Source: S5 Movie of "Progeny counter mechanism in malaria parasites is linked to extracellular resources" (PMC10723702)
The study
The authors use super-resolution (Airyscan) live imaging of single blood-stage Plasmodium parasites to follow nuclear number, nuclear volume and cell volume over time, under different culture conditions.

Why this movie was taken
It is the reduced-nutrient condition. Plasmodium falciparum 3D7 was kept in culture medium diluted to 0.5x with 0.9% NaCl for about 24 h before imaging, and filmed in equally diluted imaging medium; late trophozoites were selected. The parasite carries two episomal markers: cytosolic GFP (green, parasite cell body) and mCherry with a nuclear localization signal (magenta, nuclei). Left panel: the two fluorescence channels; right panel: the same overlaid on brightfield, which also shows the host red blood cell and its neighbours. Each frame is a maximum intensity projection of 20 slices 0.36 µm apart, one every 30 min; the printed clock runs from 00:00 to 18:00 h. Scale bar 2 µm.

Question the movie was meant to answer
How do the parasite cell and its nuclei change over time when nutrients in the medium are diluted?

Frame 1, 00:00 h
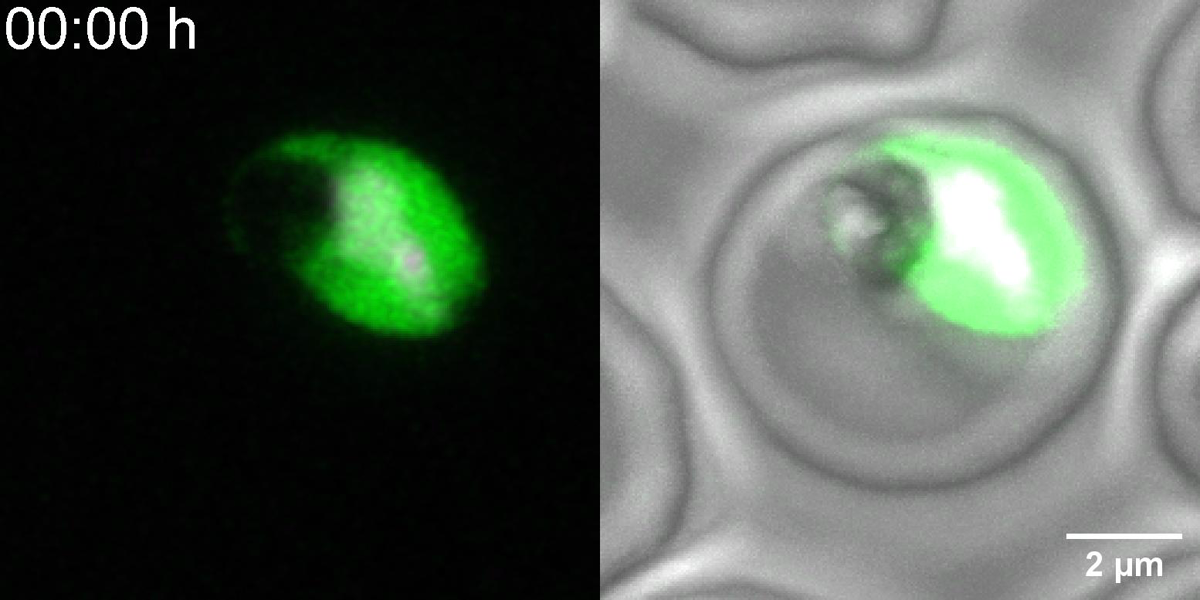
A single *Plasmodium falciparum* parasite is growing inside a human red blood cell, enclosed in a vacuole. It feeds by digesting host haemoglobin in its food vacuole, where the freed haem crystallises as haemozoin, and it imports other nutrients from the medium, including isoleucine, which human haemoglobin lacks. From other work, the parasite next enters schizogony: nuclei replicate their DNA and divide repeatedly and asynchronously in a shared cytoplasm, with the nuclear envelope intact, before one final segmentation packages them into daughter merozoites. Diluting the medium with isotonic saline cuts nutrient supply without a large osmotic change, testing whether the parasite adjusts its growth, nuclear number or nuclear size.

The parasite is now a late trophozoite, occupying only part of its host. Cytosolic GFP fills the cell body but is excluded from the food vacuole, which the cytosol surrounds as a very thin rim; dark, refractile haemozoin lies there in brightfield. The mCherry-NLS signal forms one continuous elongated territory beside the vacuole, most consistent with a single nucleus before division. A small bright mCherry focus within it could be a locally concentrated reporter, but the projection cannot exclude overlapping structures. The host membrane is intact and round, so the infection is still in its growth phase.

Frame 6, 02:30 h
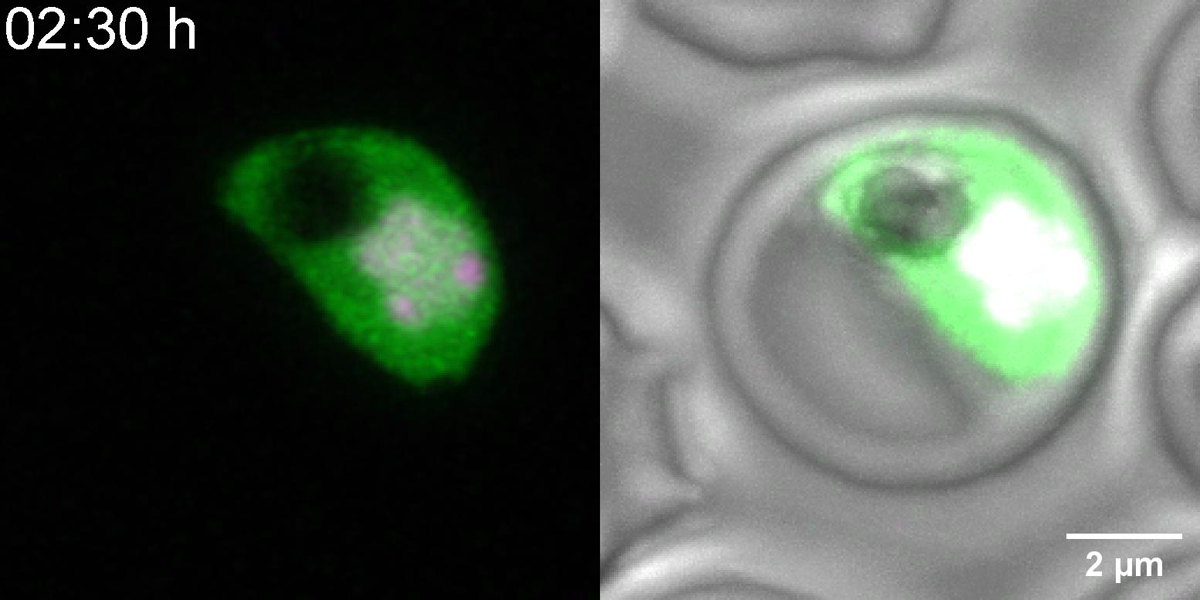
The parasite keeps growing in diluted medium, and its nucleus is reorganising, probably in preparation for its first division. The cytosolic GFP body extends further along the host membrane and into the red cell, a modest enlargement in projection. The cytosol around the food vacuole looks thicker, but this rim comes and goes, so rotation or vacuole movement probably contributes.

Through the first two hours the nucleus carries one mCherry-NLS focus, which strengthens and by 02:00 sits at the tip of a nuclear extension. By 02:30 the nucleus is broader and more compact, with two separate foci at different edges. This pattern would fit duplication and separation of a nuclear-pole-associated region, such as that beside the centriolar plaque, the parasite's spindle-organising centre. The reporter does not identify these foci, however, and rotation could have revealed a second one. The nuclear territory remains continuous, so two foci are not yet two nuclei.

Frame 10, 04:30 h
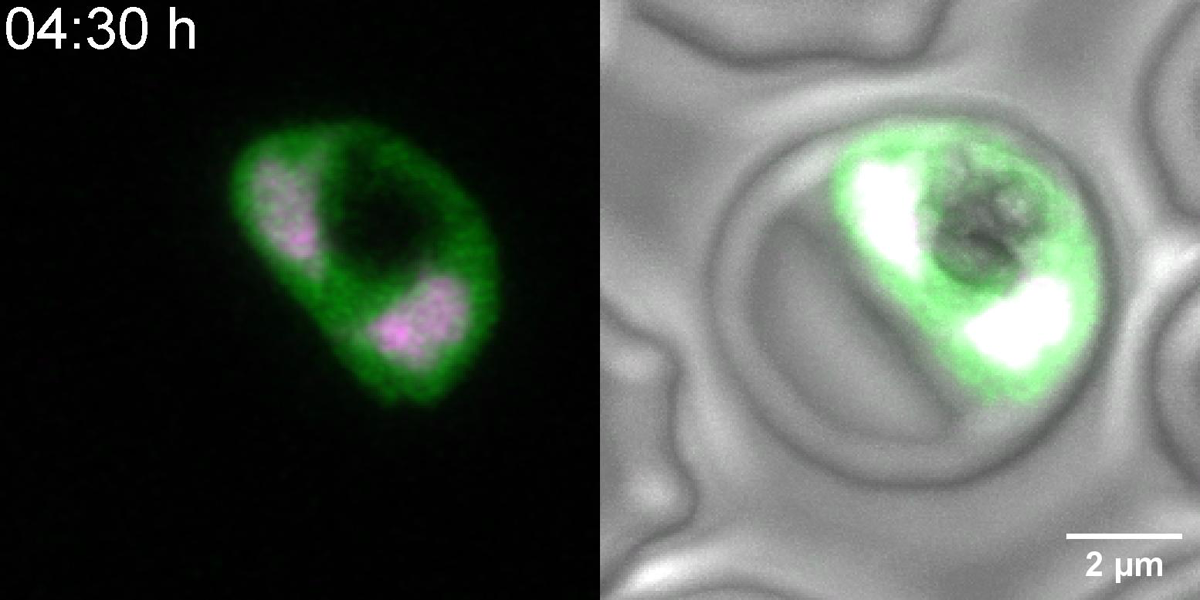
The parasite completes its first visible nuclear division, entering schizogony despite diluted medium. The nucleus stays broad and compact until 03:30, stretches beneath the food vacuole by 04:00, and by 04:30 has become two smaller, well-separated mCherry-NLS territories flanking the vacuole. Stretching and separation therefore take about an hour, after hours of slower reorganisation. An elongating intranuclear spindle probably drives this, though microtubules are unlabelled. The reporter remains nuclear in the sampled frames, consistent with closed mitosis, and GFP cytosol still joins both nuclei, so the cell itself has not divided.

The earlier spindle-pole reading of the two foci is now weaker: a single focus dominates at 03:00–03:30, and the brightest signal lies mid-nucleus during stretching. Each daughter then carries a brighter patch on the side roughly facing its sister, as if a shared nuclear compartment, perhaps the nucleolus, had been partitioned. The food vacuole shifts between the daughters, probably as the nuclei and vacuole rearrange in crowded cytoplasm, while the cell body enlarges little in projection.

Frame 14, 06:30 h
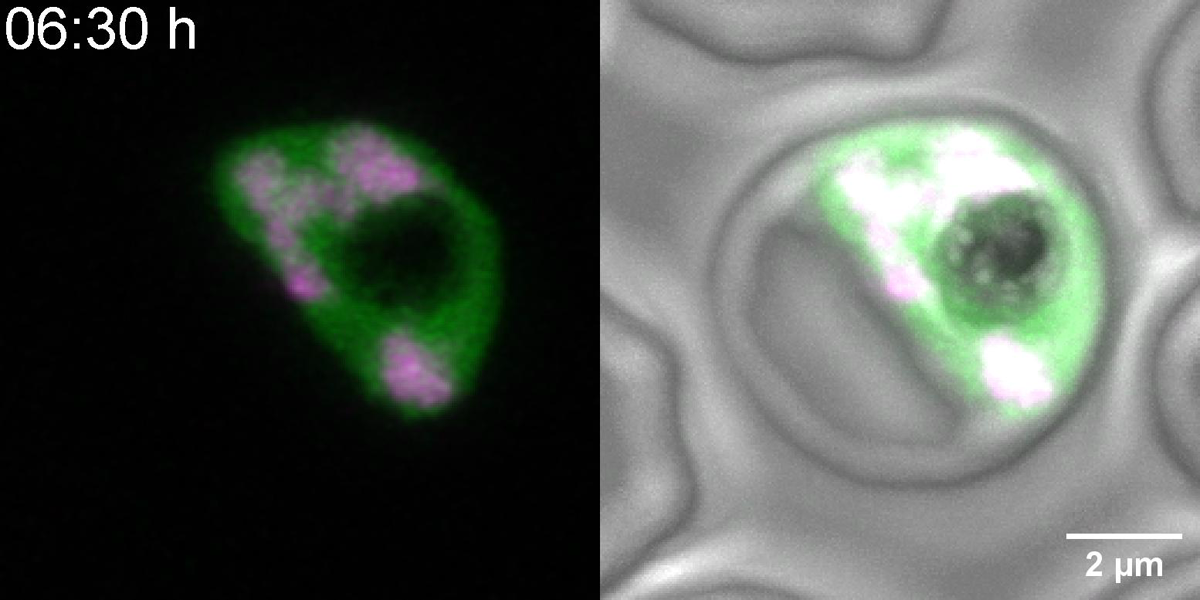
The two sister nuclei have fallen out of step: the one at the narrow end of the parasite has divided about two hours after the first division. This nucleus elongates from 05:00 and by 06:00 stretches along the outer side of the food vacuole. By 06:30 only a compact mCherry-NLS territory remains at the narrow end, while a bright new mass caps the opposite side of the vacuole. The half-hour gap hides the passage, but two observations make them a sister pair. Compact nucleus and cap together carry about as much mCherry as the stretched nucleus did, and a very faint thread of mCherry curves between them around the vacuole's outer side, as expected of a nuclear bridge left by closed mitosis. The parasite now has three nuclei, one daughter having been carried around the vacuole.

The other sister becomes irregular and dimmer, then ends in a thin extension with a bright tip, perhaps preparing its own division. The brightest patches no longer face the sister nucleus, so they do not settle what compartment they mark. Continuous GFP cytosol shows that the nuclei still share one cell, which has enlarged only slightly; diluted medium has not stopped nuclear multiplication.

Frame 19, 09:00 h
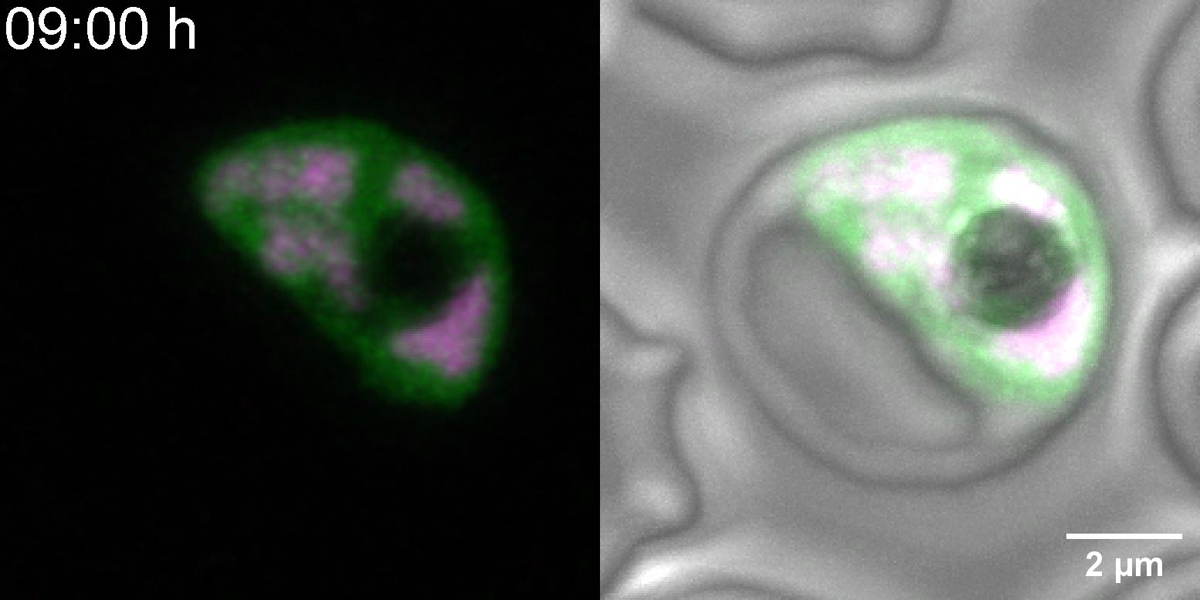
The parasite now has five nuclei in one cytoplasm, so nuclear multiplication continues in diluted medium. The irregular nucleus draws together by 07:00, then by 07:30 two mCherry-NLS territories lie there, a brighter one at the parasite's edge and a fainter one beside the food vacuole, separated by GFP cytosol. This is probably its division, roughly an hour behind its sister's. A narrow signal joins it to the cap at 07:00, but together its two products hold about as much reporter as it did before, so the link is more likely overlap in projection than shared origin.

The cap is probably the next to divide. It stretches into two lobes by 08:30, and by 09:00 only a short remnant with less than half its mCherry stays over the vacuole, while a bright block appears at the near end of the edge territory, whose signal roughly doubles. One daughter has apparently moved up against that neighbour, about two and a half hours after the cap itself formed. The faint territory beside the vacuole regains signal and looks patchy, which rules out simple bleaching; changed depth or nuclear import of reporter could explain it. The nucleus on the other side of the vacuole changes shape but stays undivided. The cell body hardly enlarges in projection and shows no segmentation.

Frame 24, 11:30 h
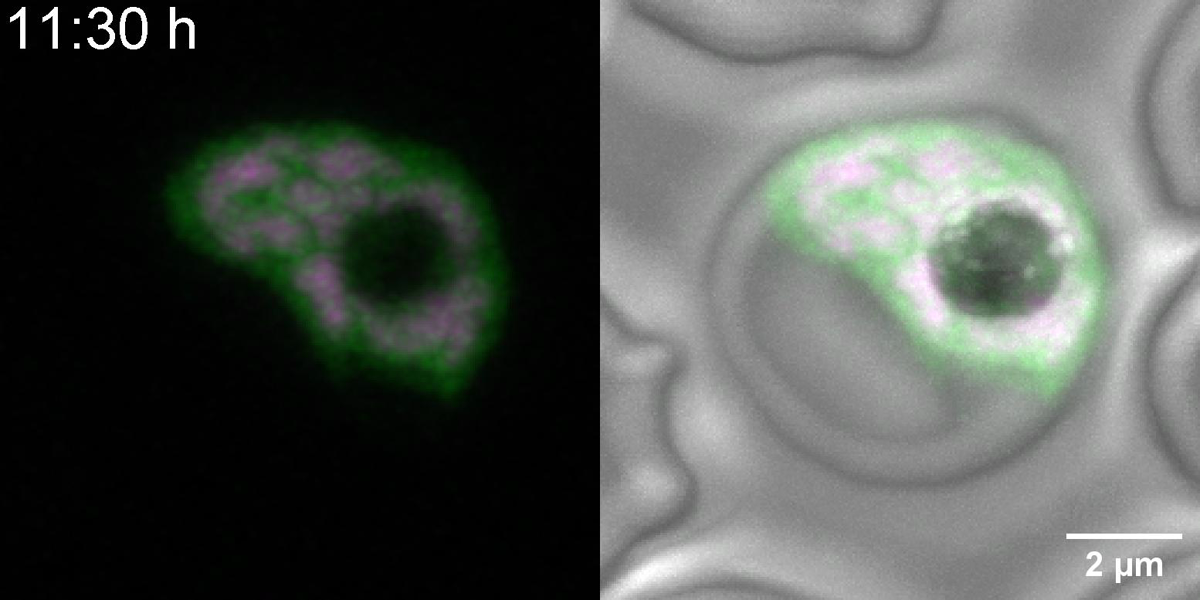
The parasite moves from five nuclei to a crowded set of smaller ones, so repeated divisions are still going on in diluted medium. The clearest is the nucleus across the food vacuole from the cap: undivided at 09:00, it is two well-separated mCherry-NLS territories by 09:30, so its separation took at most half an hour. The bright block beside the edge nucleus also comes clear of it by 09:30 and lies next to the cap remnant with a similar amount of mCherry, as expected of the cap's two daughters. That makes six nuclei. Four descend from the sister that divided first and two, larger ones from the later sister, so the early difference in timing has carried into the next round.

Bright, compact nuclei lie beside faint, diffuse ones at 10:00, consistent with asynchronous nuclear cycles, though depth also affects brightness. By 11:30 small patches, perhaps eight or more, fill the broad end and ring the vacuole; overlap prevents a firm count or further tracing of lineages. Each nucleus is dimmer, but the mCherry summed over the parasite stays nearly constant while nuclear territory expands, so the reporter is being shared among more nuclear space; bleaching is not needed to explain it.

GFP cytosol remains continuous, with gaps where nuclei exclude it, so segmentation has not visibly begun. The cell body curves around the remaining host cytoplasm with little net enlargement.

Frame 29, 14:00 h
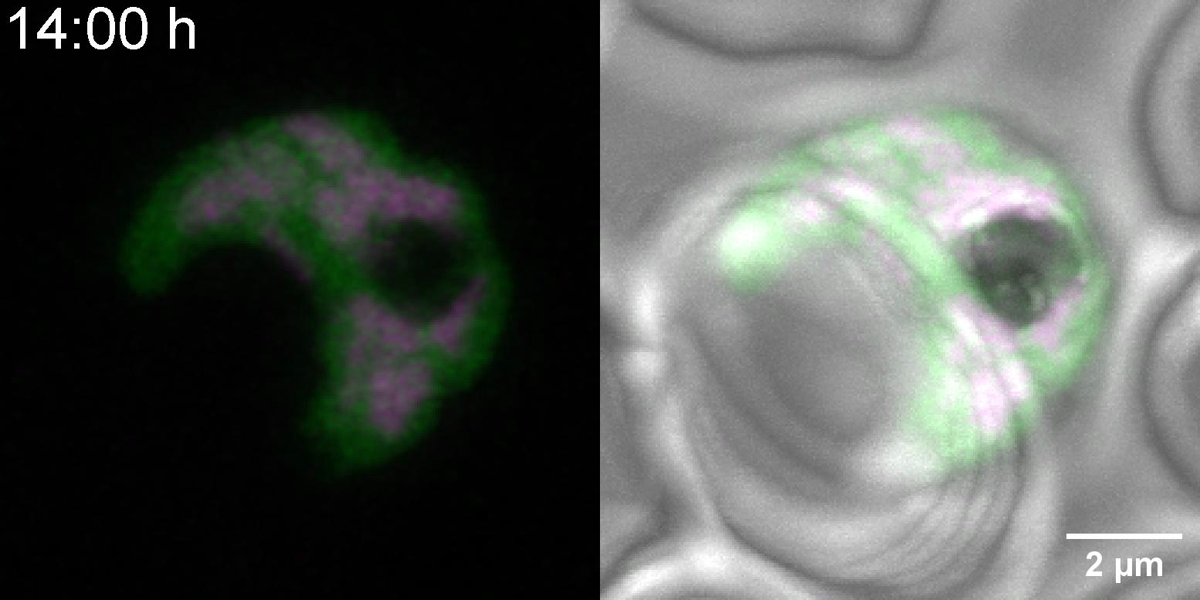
The parasite wraps further around the remaining host cytoplasm while its nuclei stay crowded in one shared cell. Between 11:30 and 13:00 its GFP cytosol pushes two arms along the red cell membrane, giving a deep crescent that then changes little. The broad end thins as its arm lengthens, so reshaping explains part of this, with probably modest growth as well, fed by host haemoglobin and medium nutrients.

Nuclear territories spread into both arms, leaving the tips nearly free of mCherry-NLS. They merge and re-separate between frames, so further divisions are likely but cannot be counted. The patches blur at 13:00 and are clearer at 14:00, which argues against bleaching alone for the earlier dimming. Haemozoin stays packed in a single food vacuole, perhaps slightly more compact.

GFP remains continuous, with no visible segmentation into merozoites. At 14:00 a drifting cell or other object probably overlies the host in brightfield; the parasite's preserved crescent gives no sign of egress.

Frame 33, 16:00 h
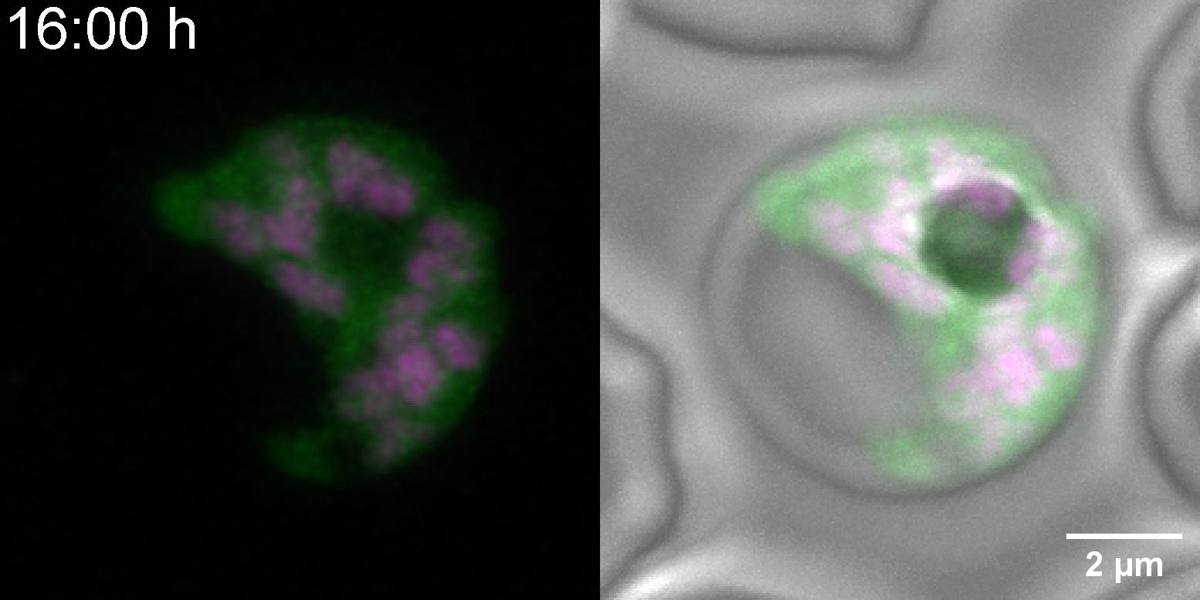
The parasite's nuclei have become a set of smaller, better-separated units, probably late in nuclear multiplication. Until 15:30 mCherry-NLS forms broad, blurred territories; by 16:00 these resolve into roughly ten or more compact patches around the food vacuole and in the lower arm, some still touching. Further divisions probably contributed, but so many are unlikely within half an hour. Rotation, spacing of nuclei that already existed, or nuclear compaction before merozoite formation could also explain the sharper pattern.

The cytoplasm also rearranges around the food vacuole. At 14:00 the vacuole still shows as a GFP-poor hole, but from 14:30 GFP appears across it and by 15:00 reaches about three quarters of the level in the rest of the cell, without nuclei following. Cytosol has probably flowed above or below the vacuole, freeing it from the upper and lower limits of the cell; leakage into it is less likely.

The cell reshapes more than it grows: the lower arm extends along the host membrane while the other arm shortens, perhaps partly by turning. The lower arm's tip curls into a thin hook by 15:00 and closes around a round GFP-free pocket at 15:30, which makes wrapped host cytoplasm more likely than a vacuole; by 16:00 only a faint bridge spans that region.

The overlying cell has drifted off, revealing an intact, round host with unconsumed cytoplasm. GFP outlines no individual merozoites, so segmentation is still not evident.

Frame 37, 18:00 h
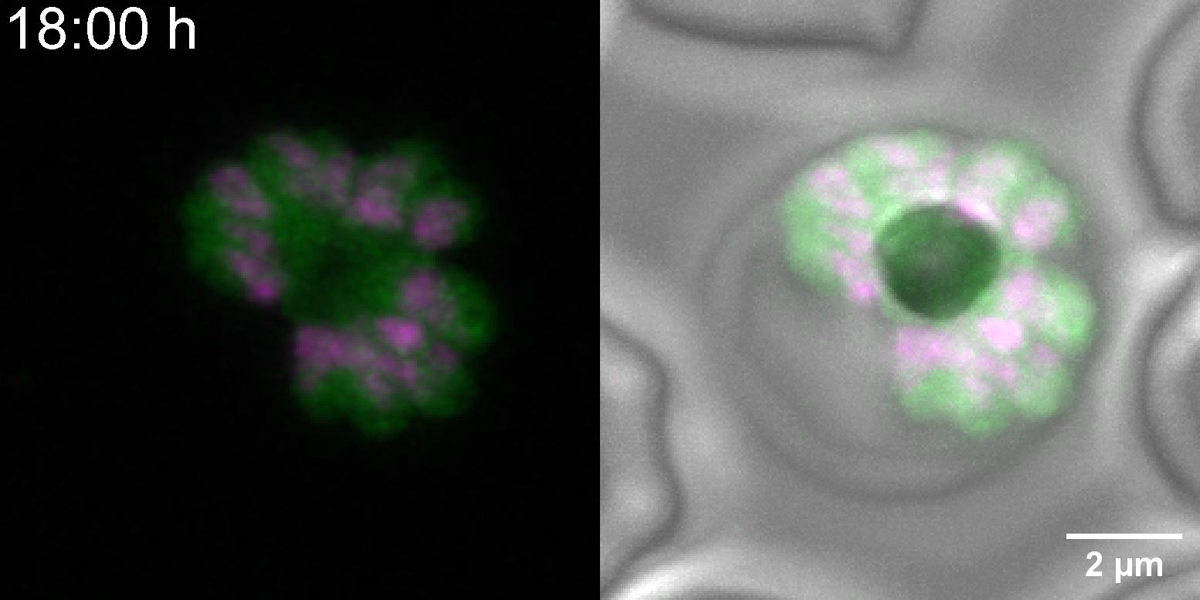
The parasite has switched from multiplying nuclei to segmentation, packaging them into daughter merozoites. By 16:30 mCherry-NLS resolves into about 13 compact nuclei spaced around the food vacuole, and later frames show about 13 to 16, with no clear rise because overlap makes every count a minimum. This favours nuclear spacing and compaction over a burst of division at 16:00.

The GFP outline begins to scallop at 16:30, and by 17:00 it has many bulges holding a nucleus. One bud, at the tip of a crescent arm, holds a single nucleus and hangs on a narrow GFP neck; by 17:30 it has been drawn back against the main mass. The clefts then deepen until the parasite is a lobed cluster at 18:00. In other work, an inner membrane complex and a contracting basal ring shape each bud. Several lobes now have nuclei inward and GFP cytosol outward, as expected if the merozoites' apical ends face out (PMC7302870).

The crescent arms draw in around the single haemozoin-filled vacuole, probably the future residual body, so the cell covers less area than at 16:30. Central GFP suggests that abscission is incomplete, and the intact host shows no egress. Diluted medium therefore did not prevent segmentation, but without a full-nutrient control this cell cannot show whether it reduced merozoite number or size.

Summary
The parasite feeds on host haemoglobin and imported nutrients, multiplies its nuclei in one shared cytoplasm, then partitions that cytoplasm into merozoites. In diluted medium it began with one apparent nucleus (00:00), which reorganised for hours and separated into two by 04:30. The sisters then fell out of step: one divided by 06:30, sending a daughter around the food vacuole, and the other probably by 07:30. The earlier sister's two daughters divided again by 09:00 and 09:30, giving five and then six nuclei, and by 11:30 a crowded set of perhaps eight or more. Continuous GFP cytosol showed that the nuclei still shared one cell.

Between 11:30 and 13:00 the parasite spread along the host membrane into a deep crescent, with probably modest growth. From 14:30 GFP cytosol appeared across the food vacuole. By 16:30 mCherry-NLS resolved into about 13 compact nuclei, with 13 to 16 visible later. The cell outline was scalloped by 17:00 and deeply lobed by 18:00, as segmentation packaged nuclei into budding merozoites around one haemozoin-filled vacuole. Abscission was not clearly complete, and the parasite did not egress.

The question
The movie answers this partly. Under diluted nutrients, this parasite still progressed from one nucleus to at least 13 to 16 and began segmentation (00:00, 04:30, 09:00, 16:30–18:00). Individual nuclei became visibly smaller as their number rose. The cell body grew from roughly 17–20 µm² in projection to about 33 µm² at 15:30, much of it in the first six hours, while reshaping from an oval to a crescent; it then drew in to about 28 µm² as a lobed cluster. Cell growth was therefore less than twofold in projected area while nuclear number rose more than tenfold. Summed mCherry roughly doubled by 10:00 and then held steady, so dimmer nuclei reflect reporter spread over more nuclear space.

The projection prevents reliable volumes, and overlap makes late nuclear counts minimum estimates. A companion movie of the same reporter line, with no dilution stated, shows a similar proportional growth and segmentation with host cytoplasm left over, but one cell per condition cannot show whether dilution changed nuclear number, nuclear volume, cell volume or timing. Those effects require 3D segmentation of many parasites in both media.

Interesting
Sister nuclei divided about an hour apart (06:30 and 07:30) despite sharing cytoplasm, and by 09:30 the earlier lineage had four nuclei to the other's two. In other work, sister timings are not independent and fit competition for a shared, limiting replication resource (PMC13408688), so the later sister may simply have waited its turn. I am fairly sure of the asynchrony, but not its cause here. Labelled PCNA and tubulin, imaged every few minutes, would time replication and mitosis.

The food vacuole excluded GFP until 14:00, but from 14:30 GFP lay over it, about two hours before buds were obvious. Most likely cytosol moved above or below the vacuole; leakage into it is less likely. The same change in the companion cell suggests a normal late step. I am confident of the signal, not its location. Single optical slices with a vacuole-membrane marker would separate these.

Considerable host cytoplasm remains at segmentation, so the parasite did not need to fill its host before budding. The companion cell also left much host cytoplasm and still released merozoites, so leftover space alone is no sign of limited growth; commitment may depend on internal state. Volumes at first budding, compared across media with and without isoleucine restoration, would test this. In other work, isoleucine withdrawal slows parasites only if it precedes schizogony (PMC7140564), so the 24 h of dilution before filming may matter most.

